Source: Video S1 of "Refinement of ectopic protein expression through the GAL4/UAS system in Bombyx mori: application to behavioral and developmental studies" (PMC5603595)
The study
The authors modify the UAS vector used to express transgenes in silkmoths, and use it to label neurons, image their activity and block their synaptic output.

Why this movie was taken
It tests a new calcium indicator strain. GCaMP5G (brighter when calcium rises) is expressed with BmOR1-GAL4 in neurons carrying the receptor for the sex pheromone bombykol. Their axons run from the antenna to the toroid, a glomerulus of the antennal lobe, where the authors measured fluorescence. The moth is fixed in place with its brain exposed, and clean humid air flows over the antennae; for stimulation the air is switched for 0.5 s through a tube holding bombykol on filter paper. Single greyscale panel, no labels; 20x water-immersion objective, 10 frames per second, 100 frames (10 s). The dose in this movie (10 µg in the related figure), the moment of stimulation and the scale are not given.

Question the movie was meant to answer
Does GCaMP5G fluorescence in these axons change during a bombykol trial, and if so when, where and for how long?

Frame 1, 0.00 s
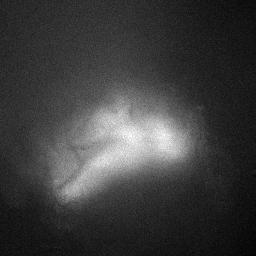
The cells glowing here are the male moth's bombykol receptor neurons, seen where their axons reach the brain. Their cell bodies sit far away in the antenna, under hair-like sensilla, where bombykol binding to BmOR1 (with its co-receptor Orco) opens cation channels. From other work, the resulting spikes travel down the antennal nerve to the toroid, part of the enlarged male glomerular complex. There, voltage-gated calcium channels open in the axon terminals and trigger transmitter release onto projection and local neurons. GCaMP5G reports that terminal calcium, so the trial asks whether a 0.5 s pheromone puff raises it, where, and for how long.

In this frame the axons are already visible as a thick band that widens into a broader region with two especially bright patches. The band is probably the axon bundle and the broad region probably includes the toroid, though no label confirms this. Brightness differences between them may simply reflect how densely the axons are packed and how much indicator they hold. Fine dark lines crossing the weaker region could be tracheae supplying air.

The neurons are probably at rest, since GCaMP5G fluoresces somewhat at resting calcium, but one frame cannot exclude ongoing spiking. This serves as the provisional baseline.

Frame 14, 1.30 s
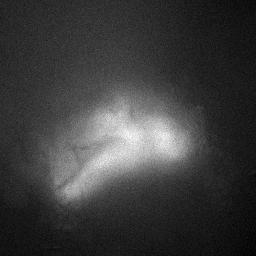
The bombykol receptor neurons hold a steady level of axonal calcium over these 1.3 s. GCaMP5G brightness changes by only about 1% in the labelled tissue as a whole, with no lasting rise and no wave of signal moving from the axon band into the broader region. This supports the earlier reading that the neurons are near rest, with calcium entry matched by pumping and exchange out of the axons.

A bombykol volley should brighten the terminals within a few frames, because GCaMP5G typically responds within a few hundred milliseconds. The pheromone has therefore probably not yet reached the antenna, although the puff's timing is unknown. Sparse, unsynchronised spontaneous spikes could still be occurring, since their small signals would be averaged away across many overlapping axons. The dark lines keep their place and contrast, so the brain is lying still enough for the flat signal to be taken as the axons' own.

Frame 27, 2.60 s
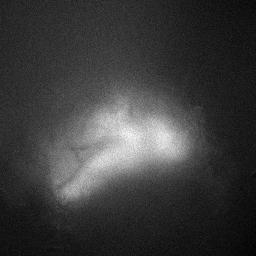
The bombykol receptor neurons still show no calcium response by 2.60 s: GCaMP5G does not rise in the axon band or in either bright patch, and no group of terminals loads calcium ahead of the others. The puff has probably still not reached the antenna.

The signal is not perfectly flat. The labelled tissue has faded by about 2% since the start, roughly 0.7% per second, and the distant background fades at a similar rate. A loss shared by the whole field fits slow bleaching or a small lamp drift better than falling calcium. The patch farther from the band has lost slightly more, about 3%, for which a small tilt of the tissue, local bleaching or a slight fall in calcium are all possible.

The dark lines hold position to within a small part of their own width, so the exposed brain moves very little. These 2.6 s therefore make a good baseline: a later rise would stand out against a slow, smooth decline.

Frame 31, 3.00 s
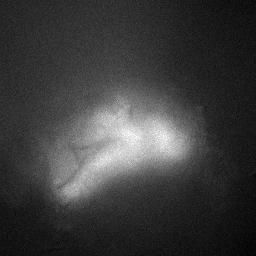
The bombykol receptor neurons are probably just starting to load calcium in their axons. After a slow, smooth decline, GCaMP5G rises by about 1.5% in the single step from 2.90 to 3.00 s, averaged over the labelled tissue. The gain is too small to trust in any one spot, but it is about ten times the usual scatter of that average, and nothing like it occurred earlier in the recording.

The gain is not confined to the patches. Both patches, the tissue joining them, the axon band and much of the weaker region beside it all gain roughly 1 to 2.5%, while the distant background gains much less. This fits incoming spikes opening voltage-gated calcium channels along the axons as well as in the terminals, although glow spreading from the brightest tissue would also widen it.

The dark lines neither move nor sharpen over this step, so a shift in focus is an unlikely cause. One frame is still little evidence: calcium entry should keep building over the next few frames, whereas a momentary flicker should vanish.

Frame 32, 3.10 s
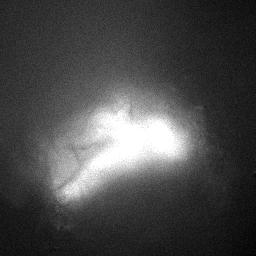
The bombykol receptor neurons now respond together: within one 0.1 s frame, calcium surges in their axons, and GCaMP5G brightens by about 30% wherever it is still graded, including the axon band's far end and the weaker region, while the patches and the tissue joining them jump to white. The distant background gains only about half as much in proportion and the dark lines stay in place, so neither a lamp change nor movement explains the jump. The faint gain at 3.00 s was therefore probably the onset.

The likely cause is bombykol reaching the antenna and driving many neurons to spike at nearly the same time, opening voltage-gated calcium channels and probably triggering transmitter release in the toroid. Such a steep rise, near the indicator's speed limit, fits synchronous firing, though video compression could have sharpened the step.

The band rises as early as the rest, and its contrast with the dim tissue alongside grows in the same proportion as its brightness. Calcium is therefore probably rising within the band's own axons, with scattered light adding some of the glow. Clipping of the brightest tissue hides which part responds most.

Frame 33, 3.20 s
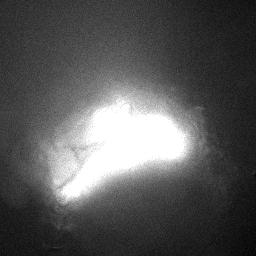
The bombykol receptor neurons are still gaining calcium, so entry continues to outpace clearance. GCaMP5G now saturates both patches, the tissue joining them and almost the whole axon band, including its narrow far end, which was still graded at 3.10 s. That end has a crisp border well away from the patches, so calcium is probably rising within the axons there and not just being lit by scattered light.

The continued climb argues against a one-frame compression step. Sustained firing as bombykol keeps activating receptors would explain it, but GCaMP5G also lags behind calcium, so some of the gain may report spikes already fired.

The widening white area does not show activity spreading backward along the axons: dimmer parts simply reach the clipping limit later. The weaker tissue around the dark lines brightens too, through scatter, out-of-focus axons or both. Clipping now hides the peak and any difference between terminals and axons.

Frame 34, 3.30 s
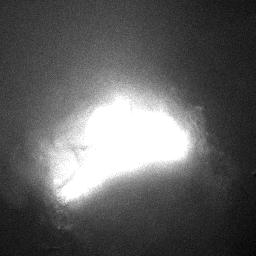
The bombykol receptor neurons are still loading calcium about 0.3 s after the probable onset, but the climb is already slowing. Their core signal is clipped, yet GCaMP5G keeps rising where there was room: the weaker region beside the axon band is now nearly white between the dark lines, and the rim of the patches fills in. In the tissue that stays graded, the step from 3.20 to 3.30 s is about two thirds of the one before.

The weaker region may contain responding axons of its own, sparser or deeper than those in the band, but its brightening does not prove this. It is now about 1.9 times its resting brightness, and so is the dim margin along the band's opposite edge; the weaker region gains more light only because it began brighter. Scattered light and out-of-focus axons therefore both remain possible. The dark lines stay darker than their surroundings, as expected of unlabelled structures such as tracheae.

If the pheromone arrived near 3.0 s, a 0.5 s puff would probably still be driving receptors. The slowing fits firing that has begun to adapt, or an indicator and calcium level nearing a plateau. Clipping hides whether the core slows in the same way.

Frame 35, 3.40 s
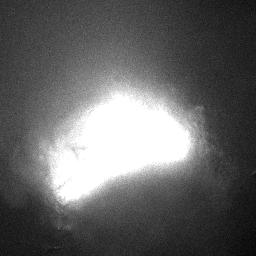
The bombykol receptor neurons still gain calcium about 0.4 s after the probable onset, but ever more slowly. GCaMP5G now clips across most of the weaker region beside the axon band, leaving only fragments of the dark lines, and the rim around the patches brightens further. The lines vanish mainly because the tissue around them, and then the lines themselves, reach the white limit.

The slowing is clear in the dim margins that stay graded: they gain less than half as much in this 0.1 s as they did from 3.10 to 3.20 s. In another moth, pheromone receptor neurons reach peak firing within about 50 ms of odour onset and then fall toward a steadier rate (PMC11449909). A similar early burst followed by adaptation would produce this decelerating climb, because calcium keeps accumulating while firing slows, as long as entry exceeds removal by pumps and exchangers. The indicator's lag stretches it further.

A calcium level approaching balance, or indicator nearing saturation, could produce the same shape. The core's own peak remains hidden.

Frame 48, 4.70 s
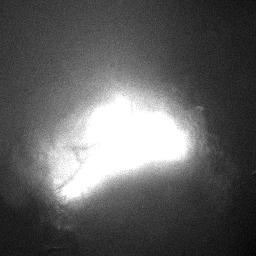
The bombykol receptor neurons pass their visible calcium peak and begin to recover. GCaMP5G in the weaker region climbs slowly to a maximum near 3.8 s, about 0.8 s after the probable onset, then falls, faintly by 4.0 s and clearly by 4.3 to 4.7 s. The dark lines re-emerge in the same places, so focus or movement is an unlikely cause, and a decline this soon after the steady baseline is unlikely to be bleaching.

If bombykol arrived near 3.0 s, the puff ended around 3.5 s. Firing has therefore probably dropped, through odour loss and adaptation, until pumps and exchangers remove calcium faster than it enters. The fall is much slower than the initial surge: lingering bombykol, residual firing, slow clearance and slow calcium release from GCaMP5G could all contribute.

The rims of the patches and band also recede, so the decline is widespread. Both patches remain clipped, so terminals and axons cannot be compared for peak timing or recovery rate.

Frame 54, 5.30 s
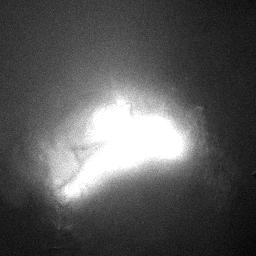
The bombykol receptor neurons keep clearing calcium, smoothly and without a second surge. From 4.70 to 5.30 s, GCaMP5G in the still-graded tissue falls from about 70% to just over half of its peak rise, and the clipped area shrinks by about a quarter around both patches and along the axon band. The weaker region darkens from near white to light grey, still roughly 60% above its resting brightness. A dark notch reopens at one margin between the patches, perhaps an unlabelled trachea or a gap between axon groups that the glow had hidden.

The steady decline suggests that pumps and exchangers now outpace calcium entry, with no sign of renewed synchronous firing. Recovery is far from complete about 2.3 s after the probable onset: the patches and most of the band remain clipped, whereas they were graded at baseline. GCaMP5G's slow decay, typically several hundred milliseconds or more, explains part of this tail, and lingering bombykol or residual firing probably adds to it.

The band's far end and the patch rims leave clipping first probably because they were dimmer, so this does not show that axons recover before terminals.

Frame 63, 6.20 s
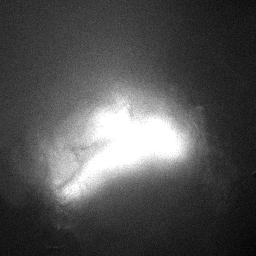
The bombykol receptor neurons continue to recover, but at about half the previous speed. In these 0.9 s, GCaMP5G in the graded tissue falls from 53% to 39% of its peak rise, passing the halfway point near 5.5 s, about 1.7 s after its peak. The weaker region is still about 45 to 50% above rest. The clipped area keeps shrinking: the band's far end is graded again and the patch beside the notch retreats from its rim. The dark lines stay in place, so the loss is not movement.

A fast fall giving way to a slower one fits clearance that weakens as calcium drops. About 3.2 s after the probable onset, the indicator's own decay should be largely complete, since GCaMP-type indicators generally decay at 1 to 5 per second (PMC4630588). The remaining signal therefore probably reflects calcium still raised in the axons. Bombykol lingering on the sensilla could sustain some firing, or mitochondria that took up calcium could be releasing it slowly; the movie cannot separate these.

Within this interval the notch shows a thin dark line with glow on both sides, clearest around 5.6 to 5.9 s, favouring a trachea over a gap between axon groups. The core is still clipped, so terminal recovery remains hidden.

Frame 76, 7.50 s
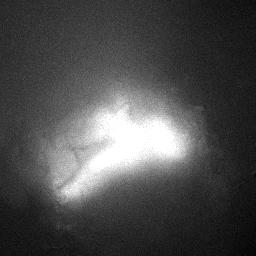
The bombykol receptor neurons are still lowering their axonal calcium, more gradually and with no second surge. Over these 1.3 s the clipped GCaMP5G area draws in by about 30%: the patch beside the notch loses its rim, the tissue between the patches narrows, and more of the band toward its far end becomes graded. The weaker region falls as well, from about half above its resting level to a little over a third. The dark lines there keep their positions, so movement explains little of this.

About 4.5 s after the probable onset, the core remains clipped, unlike at baseline, and all graded tissue is still brighter than at rest, so calcium stays raised well beyond a 0.5 s puff. This long tail makes GCaMP5G's own decay a less likely explanation and favours continued low-rate firing or slow calcium clearance. Bleaching at the rate of the pre-stimulus fade would account for only about a tenth of the weaker region's fall.

The dark line at the notch is clear near 6.7 s and less distinct at 7.50 s, so small focus changes probably affect it and calling it a trachea remains tentative.

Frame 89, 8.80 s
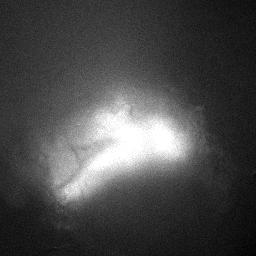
The bombykol receptor neurons are still slowly removing calcium, about 5.8 s after the probable onset and with no second surge. GCaMP5G loses more of its clipped area: most of the patch beside the notch and more of the band toward its far end are now graded, and the tissue joining the patches is just starting to dim between two brighter cores. The weaker region keeps falling too, but it is not yet at rest: it remains nearly 30% brighter than before the response, close to the excess in the graded part of the band.

The two-patch pattern of the baseline is beginning to return, as expected if the same axons are relaxing toward rest. Clipping persists in the cores and mid-band, so recovery there cannot be timed, but the graded tissue shows that a bit over a fifth of the peak rise is left. Weak continued firing or slow calcium extrusion remain the likeliest causes of this tail. Bleaching lowers brightness, so it cannot explain a signal still above baseline.

The dark line at the notch is sharper again although the glow keeps fading, which fits small focus shifts and modestly favours a trachea.

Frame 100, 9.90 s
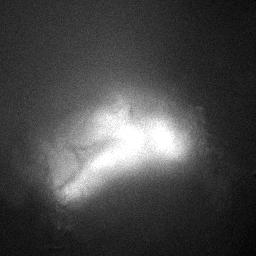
The bombykol receptor neurons end the recording still clearing calcium, very slowly and with no second surge. GCaMP5G retreats a little further in the tissue joining the patches, which now separates their two brightest cores, and in the patch beside the notch and along the edges of the band. The weaker region and the band's far end also keep falling slightly, but both end about 25% brighter than before the response. The dark lines stay in place, so movement does not explain this.

For this trial, calcium starts rising near 3.0 s and surges by 3.1 s through the patches and the axon band. In unclipped tissue the signal is halfway up by 3.2 s, peaks near 3.8 s, is halfway down near 5.5 s, and then tails off slowly. About a fifth of the peak rise remains 6.9 s after onset, and the pre-stimulus fade suggests that bleaching, if anything, makes this an underestimate. Axonal calcium thus far outlasts a 0.5 s puff, but this does not show that spiking or transmitter release lasts as long. Clipping hides the core's true peak and whether terminals and axons differ, and without a blank-air trial bombykol remains the likely, not proven, cause.

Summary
Bombykol receptor neurons detect pheromone on the antenna and carry spikes along axons to the toroid (PMC3128102), where, from other work, calcium entering their terminals triggers transmitter release. GCaMP5G reports that axonal calcium. From 0 to 2.9 s it shows no rise in the axon band or the broader region with two bright patches, only a slow fade of about 0.7% per second shared with the background, so the neurons are probably near rest. At 3.0 s the signal rises by about 1.5% across band and patches, and at 3.1 s it surges by about 30% in tissue that stays graded, as expected if bombykol makes many neurons fire nearly synchronously. The core clips at white. Unclipped tissue is halfway up by 3.2 s, then climbs ever more slowly to a maximum near 3.8 s. It is halfway down by about 5.5 s and falls ever more slowly afterwards, probably as firing drops and pumps and exchangers clear calcium. At 9.9 s the two-patch pattern has largely returned, but the weaker region and the band's far end are still about 25% brighter than at baseline and the cores are still clipped. No second surge occurs.

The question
Yes, GCaMP5G fluorescence rises strongly once. The movie answers whether and when clearly, but where and how long only partly. The onset appears at 3.0 s and is unmistakable at 3.1 s; 3.2 to 3.4 s show the rise in both patches, the tissue joining them, the axon band and the weaker region beside it. Graded tissue roughly doubles at its peak near 3.8 s and keeps about a fifth of that rise 6.9 s after onset. Clipping hides the true peak in the core and any difference between terminals and axons. Scattered light blurs the response's borders: dim tissue on both sides of the band brightens in similar proportion, so the weaker region may or may not hold axons of its own. Without the puff time or a blank-air trial, latency is unknown and bombykol is the likely, unproven, cause.

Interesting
First, calcium rises along the axon band as early as elsewhere, and the band's contrast with its surroundings grows with it, which scattered light alone would not readily produce. Axons may admit calcium before reaching their terminals, perhaps tuning excitability or release. I am fairly confident of the rise, less of its source. Two-photon imaging below saturation, with calcium-channel block, would test this.

Second, calcium outlasts a 0.5 s puff by several seconds. Lingering pheromone, continued firing or slow clearance could explain it. In other moths, receptor neurons can keep a sustained low activity long after a pulse, more so at higher doses (PMC11449909), and in Drosophila, internal calcium stores prolong responses of receptor axon terminals to long odour pulses (PMC3226658). The long tail is fairly certain, its cause here is not. Recording spikes from single sensilla during imaging, then blocking internal stores, mitochondrial uptake or exchangers, would separate them.

Third, two bright patches appear at rest and reappear during recovery. They could be opposite sides of the ring-shaped toroid or separate terminal groups, perhaps serving different antennal regions. This is speculative. A focal stack with a neuropil stain, plus puffs to restricted parts of the antenna, would tell.

